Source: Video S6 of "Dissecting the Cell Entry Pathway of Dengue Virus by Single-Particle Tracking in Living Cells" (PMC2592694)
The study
The authors follow single fluorescently labelled dengue virus particles (serotype 2, strain PR159 S1) in living cells carrying fluorescent markers, to examine how the virus enters cells, which compartments it visits and where its membrane fuses.

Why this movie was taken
It is one of several close-ups of single virus-carrying endosomes. BS-C-1 monkey kidney cells were transfected with Rab5-eCFP (shown blue/cyan; mainly marks early endosomes) and Rab7-eYFP (mainly marks late endosomes; recorded but not displayed here). Virus is labelled with the lipid dye DiD (red), which is partly quenched and brightens when the viral membrane fuses. A white circle marks the followed particle. Single panel, merged colours. DiD was recorded at 2 Hz and CFP and YFP excitation alternated at 0.5 Hz; only frames with DiD and CFP excited together are included, so the exact frame interval is uncertain. Playback is 10× real time. No clock or scale bar is visible in the two frames checked.

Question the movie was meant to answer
How does the Rab5 signal at the endosome carrying the virus particle behave over time?

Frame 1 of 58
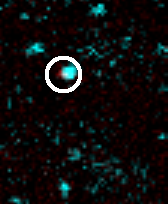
The dengue particle sits against, and is probably already inside, a Rab5-positive early endosome: its faint DiD signal partly overlaps one edge of a compact, strong Rab5 spot. Other Rab5 structures are scattered through this BS-C-1 cytoplasm without detectable virus, so the cell has many early endosomes and only this one is seen with a particle.

In other work, dengue enters such cells mainly through clathrin-coated pits, and the uncoated vesicles deliver it to early endosomes. There, GTP-bound Rab5 on the cytosolic face recruits effectors that tether and fuse endosomes and generate PI3P. As an endosome matures, it acidifies and commonly exchanges Rab5 for Rab7. Sufficient acidity, along with a suitable target membrane, lets the viral E protein drive fusion; DiD then dilutes into the endosomal membrane and brightens.

The movie therefore asks whether this endosome keeps or loses Rab5 while it carries virus. Rab7 is not displayed, so Rab5 loss alone would not prove conversion.

The weak DiD fits a still-quenched, unfused particle, though one frame gives no baseline. The offset could place virus at one side of the endosome, or reflect a neighbouring vesicle not yet merged with it; sustained joint movement would favour shared residence.

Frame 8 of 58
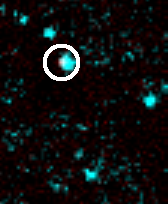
The dengue particle and its Rab5-positive endosome travel together over a short distance, which strengthens the case for shared residence over a chance overlap. The endosome keeps a strong Rab5 signal throughout, so it still has early-endosome identity, with no sign yet of Rab5 loss.

The Rab5 membrane briefly broadens to both sides of the virus, then becomes compact again with DiD back at its edge. The endosome may be changing shape or turning, or a small Rab5 vesicle may be passing too close to resolve. A separate Rab5 endosome also comes almost into contact with it, then moves away without merging. In other work, Rab5 effectors such as EEA1 tether early endosomes, and not every encounter ends in fusion; this one could equally be a chance approach along nearby microtubules.

DiD only flickers, with no sustained brightening, so there is no evidence of viral membrane fusion yet.

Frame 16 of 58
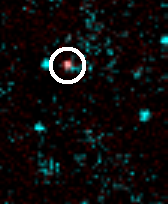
The endosome carrying the dengue particle now loses much of its Rab5, after holding a strong coat while the two stayed together. The loss starts as a fade: Rab5 strongly overlaps the virus at first, slips to roughly three-quarters of its earlier level over several frames, then drops to about 40% in the current frame. Even there a pale tint shows that some Rab5 still overlaps DiD, with a faint extension to one side. Other early endosomes keep bright Rab5 and DiD stays visible, so bleaching or focus drift is unlikely to explain it.

One possibility is maturation. In other systems, Mon1 displaces the Rab5 activator Rabex-5 and Mon1–Ccz1 activates Rab7, while GTP hydrolysis lets GDI extract Rab5 (PMC7239660). Alternatively, Rab5-rich membrane may have separated from the virus-bearing part: late on, a Rab5 structure lies beside the particle, briefly almost bridging to it. A passing neighbour explains that structure better, because the early endosome that had sat on the other side fades from its place just before, and the structure is already distinct before the largest drop. Later frames must show whether the loss lasts.

DiD is somewhat brighter in the current frame, but a single frame cannot show dequenching, and so fusion is not evident.

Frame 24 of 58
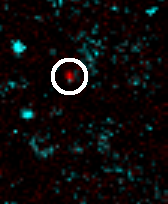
The endosome partly regains Rab5 and then loses nearly all of it. Rab5 again overlaps the particle strongly, climbing back to about 60% of its early level, then falls within one frame to about a fifth. It holds there for several frames before dropping to near background in the current frame, where only a trace marks the virus's edge. That last drop comes as the dengue particle makes its first clear shift in position.

The rebound could be fresh Rab5 recruitment, in which Rabex-5 and Rabaptin-5 reinforce active Rab5, or delivery from faint Rab5 membrane beside the particle. Some maturing endosomes in other cells show more than one Rab5 peak before Rab7 levels off (PMC8635980). Turning or a focus shift is also possible. The neighbouring Rab5 endosome moves away without merging and is already separate at the peak, so it probably did not supply the signal.

That neighbour and another nearby endosome stay bright, which favours a local loss. No bright Rab5 body is left beside the particle as the signal falls or at the place it leaves, which favours dissociation of Rab5 during maturation over splitting, although small faint vesicles would be missed. There is no clear DiD dequenching.

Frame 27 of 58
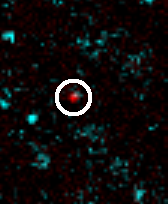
The virus-carrying endosome stays low in Rab5, but has not lost it completely. As the particle makes a quick displacement that its bright early-endosome neighbours do not share, a small Rab5 patch reappears against one flank. The patch weakens in the next frame, then partly overlaps DiD again, never regaining its earlier strength. The displacement is probably a short motor-driven run along a microtubule, followed by local jitter.

Finding Rab5 beside the virus again after this move suggests that a residual Rab5 domain travels with the endosome, though a small tethered vesicle could look the same. The frame-to-frame flicker is too brief to call fresh recruitment and could come from the patch turning or shifting in focus. In other cells, Rab5 occupies membrane domains and cycles on and off, so a shrinking domain would fit incomplete maturation.

The neighbours keep strong Rab5, so the depletion remains local. DiD shows no sustained brightening, so fusion is still not evident.

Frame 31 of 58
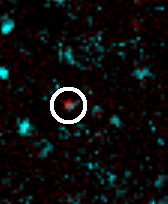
The virus-carrying endosome settles into a low-Rab5 state, neither recovering its early coat nor losing the last of the Rab5. A weak Rab5 patch stays against the dengue particle as both jitter locally, but shifts from one flank around the particle's edge and, by the current frame, partly overlaps DiD. The patch is faint, yet in every frame here it is brighter than nearly all equally small areas of the surrounding cytoplasm. Its persistence therefore favours a remnant carried by the endosome, which may be turning or changing shape, over chance speckle, though a small vesicle held alongside would look the same.

My last note suggested a shrinking domain, but this interval looks more like a plateau. Low-level Rab5 cycling on the membrane could sustain it, as could incomplete maturation; in other cells, Rab5 and Rab7 can share an endosome for a while.

A nearby early endosome stays bright, so the depletion remains local. DiD ends slightly weaker, within its usual flicker, giving no evidence of fusion.

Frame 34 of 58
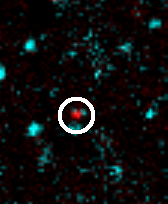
The virus-carrying endosome stays poor in Rab5, and the dengue particle moves a short way toward a faint patch of Rab5 membrane. The patch lay just beyond the particle before the move, and a small gap still separates them, so this is an approach, with no visible merger. If the two did tether and fuse, the endosome could regain some Rab5, but the patch could also be unrelated membrane.

The small Rab5 remnant against the virus weakens to a trace, then reappears on another side in the current frame. That fits the low plateau, whether from Rab5 cycling, endosome turning or background speckle, and does not establish fresh recruitment. Neighbouring early endosomes remain bright.

DiD climbs from its recent dip and is now compact and bright. Fading Rab5 overlap may make it look purer, but the rise could be the start of dequenching. After so much flicker, only a sustained increase would support viral membrane fusion.

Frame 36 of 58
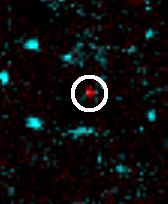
The virus-carrying endosome moves away from the Rab5 membrane it had approached, so that encounter ends without visible merger or Rab5 recovery. The dengue particle shifts sideways, then turns and travels farther from the patch, while bright early-endosome neighbours largely hold their positions. This independent, two-step motion probably reflects motor-driven transport with a change of direction or track, though two steps cannot identify the motor.

The Rab5 membrane left behind becomes brighter and elongates into a band, which could be a tubular early endosome or several vesicles clustered too closely to resolve. It does not travel with the virus, which favours a separate structure.

Only weak Rab5 specks remain around the particle, changing sides between frames and hardly exceeding the background, so the endosome stays Rab5-poor and even its residual domain is uncertain. DiD stays compact and bright at first, then slips slightly; the earlier rise has not continued, giving no clear support for viral membrane fusion.

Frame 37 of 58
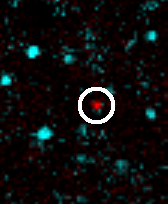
The virus-carrying endosome reverses course, moving back toward the Rab5 membrane it had just left, but still without visible merger. That membrane no longer forms a band; only faint, separated patches remain near its place. A tubular early endosome may have broken up or left focus, or clustered vesicles may have dispersed. The last frame's elongation was therefore short-lived and gives little evidence for a stable tubule.

One bright early endosome makes a displacement of similar size and direction to the dengue particle's, while others move less or hardly at all. Whole-field drift cannot explain this, but the two could be following similarly oriented microtubules or a local shift of the cytoplasm. Back-and-forth motion is common when opposing dynein and kinesin motors act on an endosome.

Weak Rab5 specks still edge the particle, so the low-Rab5 state persists without convincing recruitment. DiD stays compact, with no clear dequenching and thus no evidence of fusion.

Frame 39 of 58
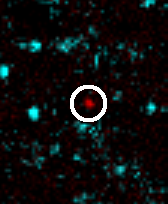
The virus-carrying endosome now drops to about its lowest visible Rab5. The small specks flanking the dengue particle give way to a faint overlap, tinting DiD paler for one frame, and then almost nothing remains by the current frame. The overlap is too weak and brief to call recruitment; it could be the last Rab5 domain turning across the virus, or background speckle. This extends the low-Rab5 plateau and fits nearly complete Rab5 release, although a remnant below the noise would be missed and Rab7 acquisition cannot be judged here.

The endosome drifts a short way sideways. A bright early endosome nearby travels farther in a different direction while keeping strong Rab5, so it probably runs on its own track and the depletion remains local. A patchy Rab5 cluster strengthens just beyond the virus but stays separated from it, with no visible merger.

DiD looks broader and paler, then compact and purer, without lasting brightening; fusion is still not evident.

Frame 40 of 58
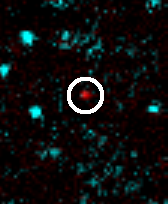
The virus-carrying endosome makes another short run, away from the patchy Rab5 cluster it lay beside, so this encounter also ends with no visible merger or Rab5 gain. The cluster itself thins to scattered specks, which suggests loosely grouped small vesicles dispersing or leaving focus rather than one stable endosome.

Three bright early endosomes nearby barely move, so the cell is not drifting as a whole. A fourth, farther off, shifts by a similar amount in roughly the same direction as the dengue particle. The two may be using similarly oriented microtubules, but one step cannot show that they are linked.

A faint Rab5 speck now tints one edge of the virus, so the near-absence in the last frame was probably the low end of the plateau's flicker, not a final loss. It is no brighter than the background speckle and does not establish recruitment. DiD stays compact without brightening, so viral fusion is still not evident.

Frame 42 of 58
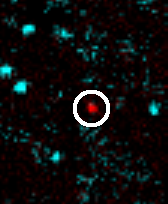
The virus-carrying endosome stays Rab5-poor and makes another abrupt run. The dengue particle first shifts slightly, then jumps toward a patch of Rab5 membrane that had gathered just beyond it. The patch thins into scattered specks as the particle approaches, and a gap remains, so there is no visible merger or Rab5 gain.

A bright early endosome nearby makes its own run one frame earlier, in roughly the opposite direction, and stops close to another early endosome without joining it. Others barely move. Such pause-and-run motion, differing between neighbours, probably reflects separate motor-driven trips along microtubules. The runner keeps strong Rab5 while the virus carrier does not, so transport alone does not explain the depletion.

A faint Rab5 streak flanks the virus briefly and then almost vanishes, within the plateau's flicker and short of convincing recruitment. DiD ends compact and somewhat stronger, partly because less Rab5 overlaps it; a single-frame rise does not establish dequenching or viral fusion.

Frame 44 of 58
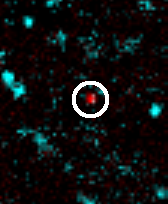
The virus-carrying endosome stays Rab5-poor, but a small Rab5 signal returns to one flank of the dengue particle. The particle pauses for a frame, with only a slight pale tint, then makes another short run and ends with a pale edge where DiD and Rab5 overlap. Loose specks lie around it. This fits the plateau's flicker, from Rab5 cycling, a turning remnant or background, and one frame cannot establish recruitment.

Two bright early endosomes that were separate now come into contact, still as two lobes. They may be tethering, as EEA1 and other Rab5 effectors allow in other cells, but merger is not visible. Another nearby early endosome first looks brighter and double, then appears dimmer and drawn out, shifted to one side; it may be deforming, splitting or leaving focus. So Rab5 can also dim elsewhere, though other bright neighbours persist.

DiD stays compact without brightening, so viral fusion is still not evident.

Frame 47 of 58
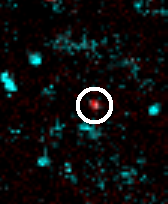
The virus-carrying endosome stays on its low-Rab5 plateau apart from a one-frame gain. Rab5 overlaps the flank of the dengue particle opposite the one it touched last, for that frame about as strongly as in the weak stage just before the plateau. It nearly vanishes in the next frame, then partly returns at the edges after a short run. Such a brief gain suggests real Rab5 membrane at the virus rather than speckle, but argues against lasting recruitment; a turning remnant, low-level cycling or a small vesicle passing over it fits better.

The run carries the virus toward a loose Rab5 cluster, which tightens into a brighter patch, but a gap remains and no merger is visible.

The two early endosomes that had met stay joined as an elongated, two-lobed body. Their lasting contact favours tethering, perhaps with fusion under way, over a chance pass. Another bright early endosome probably makes a directed run toward the pair and slows before reaching it. A third Rab5 structure alternates between compact and diffuse, so shape or focus can alter Rab5 brightness within a few frames.

DiD shows no sustained brightening, so viral fusion is still not evident.

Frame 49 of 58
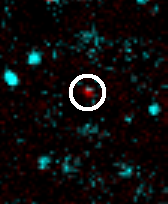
The virus-carrying endosome reverses and runs away from the loose Rab5 cluster, so this encounter too ends without visible merger or lasting Rab5 gain. The dengue particle first edges toward the cluster, which has thinned to almost nothing, then makes a much longer jump the opposite way. Bright early endosomes nearby barely move, so this is probably motor-driven transport rather than drift. A faint patch then reappears near the cluster's old site, which fits small vesicles regrouping or moving through focus.

Rab5 almost vanishes from the virus, then returns as a small cap on one edge after the run, still within the low plateau.

The two early endosomes that had met now look like one compact, oval body, their lobes no longer distinct. This strengthens the case for fusion, a known result of Rab5-driven tethering and SNARE pairing, although rotation could hide two still-tethered endosomes.

DiD is at its brightest when Rab5 is lowest, then loses about a third of its signal with the long jump, probably through motion or focus. A peak that reverses in one frame does not indicate viral fusion.

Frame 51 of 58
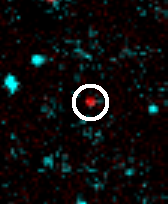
The virus-carrying endosome stays Rab5-poor while making a two-step run in one direction, short then longer, toward loose Rab5 membrane that thins to scattered specks as it approaches. A gap remains, with no visible merger or Rab5 gain. The early endosome on the far side of the particle barely moves, so whole-field drift cannot explain the run, and motor-driven transport remains likely.

The Rab5 cap seen last time does not persist: it shrinks to a slight tint on the dengue particle, then a faint streak appears on another flank. That argues against stable recruitment and fits a turning remnant, low-level cycling or passing background membrane.

The probably fused early endosome remains a single bright body, compact and then drawn out, which modestly supports fusion. Its bright neighbour shifts back and forth but ends no closer, so another merger is not under way.

DiD looks purest when Rab5 overlap is least, then slightly paler, with no sustained brightening to indicate viral fusion.

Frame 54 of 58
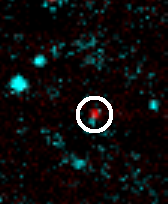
The virus-carrying endosome now shows a somewhat stronger Rab5 patch, though far short of its early coat. It makes a small move, then a longer one in a similar direction, and partly reverses. After the longer move, Rab5 specks sit against one flank of the dengue particle. In the current frame they form a brighter patch on roughly the same side, touching DiD despite the reversal. That shared movement favours a domain on the endosome or a small tethered vesicle over random speckle. It could be renewed Rab5 recruitment or delivery, but two frames cannot show this, and the low plateau has not clearly ended.

Nearby, two bright early endosomes shift modestly back and forth without merging, while another beyond the virus barely moves. A Rab5 structure farther away brightens abruptly, then weakens, so shape or focus may be altering local signal.

DiD broadens and dims, then becomes compact and brighter again, with no sustained rise to indicate viral fusion.

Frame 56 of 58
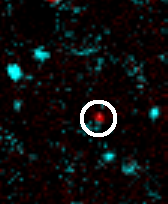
The virus-carrying endosome does not build on its recent Rab5 gain. The compact patch spreads into a weaker arc under the dengue particle, then breaks into specks just off the same flank, which argues against sustained recruitment. Its persistence on one side while the particle moves slightly one way and then farther back still favours a small residual domain or tethered vesicle, although the last specks barely exceed background.

The early endosome on the far side makes a similar return movement, while two bright early endosomes on the opposite side move the other way as a pair. These opposed shifts rule out whole-field drift and probably reflect separate microtubule tracks or local cytoplasmic flow.

Two Rab5 structures become prominent beyond the virus and persist for two frames, having probably arrived or entered focus; neither contacts it.

DiD broadens and dims, then becomes compact again, without evidence of viral fusion.

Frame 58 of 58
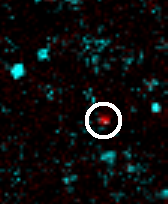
The dengue-carrying endosome ends the movie still poor in Rab5. The specks below the particle do not rebuild into a patch: a pale tint appears on one flank with a speck opposite, then shifts to other edges after the particle pauses and makes a short run. This side-switching argues against a domain fixed on one side. The Rab5 at the virus is still brighter than nearly all similar areas of cytoplasm, so a turning remnant, low-level cycling or a small attached vesicle fits better than background alone.

Two distant bright early endosomes shift in roughly the run's direction while a third stays still, which argues against whole-field drift. The two Rab5 structures beyond the virus persist but change shape and weaken, without touching it.

Overall, the endosome carries strong Rab5 early, loses it in steps with a partial rebound, then keeps only a trace. This fits early-endosome maturation, and other work finds that most dengue particles fuse in late endosomes, where anionic lipids support fusion (PMC2951369). Here Rab7 is not displayed and DiD shows no sustained brightening, so neither conversion nor viral fusion is demonstrated.

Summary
Early endosomes carry Rab5 on their cytosolic face, where it recruits the tethering and fusion machinery. In other cells, maturation commonly exchanges Rab5 for Rab7 as the lumen acidifies. Acid triggers dengue's E protein, but efficient fusion also needs anionic lipids found in late endosomes (PMC2951369).

No clock is shown and the interval is uncertain, so I give times as frames of 58. At frames 1–12 the dengue particle travels with a strong Rab5 spot, consistent with residence in an early endosome. Rab5 fades from frame 13, dips at 16, partly recovers at 17–19, steps down at 20 and reaches background at 24. From frame 25 to 58 only weak, side-switching Rab5 remains, while the particle alternates pauses with probably motor-driven runs. Several approaches to other Rab5 membranes end without visible merger.

DiD is about 15% stronger in the last dozen frames than in the first, little more than its frame-to-frame scatter. In a companion movie that ends in fusion, DiD at least doubles, so fusion is not shown here.

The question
The Rab5 signal at the virus-carrying endosome starts strong and is lost in steps. Relative to frames 1–12 it is roughly 75% at frames 13–15, 40% at 16, 60% at 17–19, 20% at 20–23 and near zero at 24. Frames 25–58 average about 6%, with frame 39 lowest and brief gains at 45 and 54. The display clips bright Rab5, so these values are approximate. Bright Rab5 neighbours persist throughout, so bleaching does not readily explain the loss. The late trace is low but exceeds matched empty cytoplasm.

The movie answers clearly that Rab5 is largely lost, but only partly how. Dissociation during maturation fits best. In the companion movie of splitting, a distinct Rab5 body is left behind; none of similar brightness is left here, though shedding in small faint vesicles remains possible. Rab7 gain cannot be judged because Rab7 is not displayed.

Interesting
1. Rab5 partly rebounds between its falls (frames 16–19). The endosome may re-recruit Rab5 before committing to maturation, or receive Rab5 membrane; elsewhere, maturing endosomes sometimes show several Rab5 peaks (PMC8635980). The rebound spans three frames but follows a one-frame low, so a focus dip or turning endosome could contribute; confidence is moderate in the signal and low in its cause. Fast volumetric imaging of Rab5 with Rabex-5 or Mon1, plus photoactivated Rab5, could separate recruitment from delivery.

2. The Rab5-poor carrier repeatedly approaches Rab5 membranes without visible merger, whereas two Rab5-rich endosomes meet and apparently become one (frames 44–51). Losing Rab5 may lower its competence for homotypic fusion. Confidence is low, with few encounters, limited resolution and clipped brightness that cannot confirm the merger. Many encounters could be scored against Rab5 level, with cargo-mixing and EEA1 depletion as tests.

3. The virus carrier moves about three times farther per frame from frame 24 onward, just after Rab5 falls, often reversing. Maturation may change its motors; in other cells Rab7 effectors recruit dynein and kinesin (PMC6331085). Confidence is low: this is one track, steps show little persistence of direction, and a Rab5-rich neighbour also makes a long run (frame 41). Tracking many endosomes with Rab5 and Rab7, with nocodazole or motor inhibition, would test this.

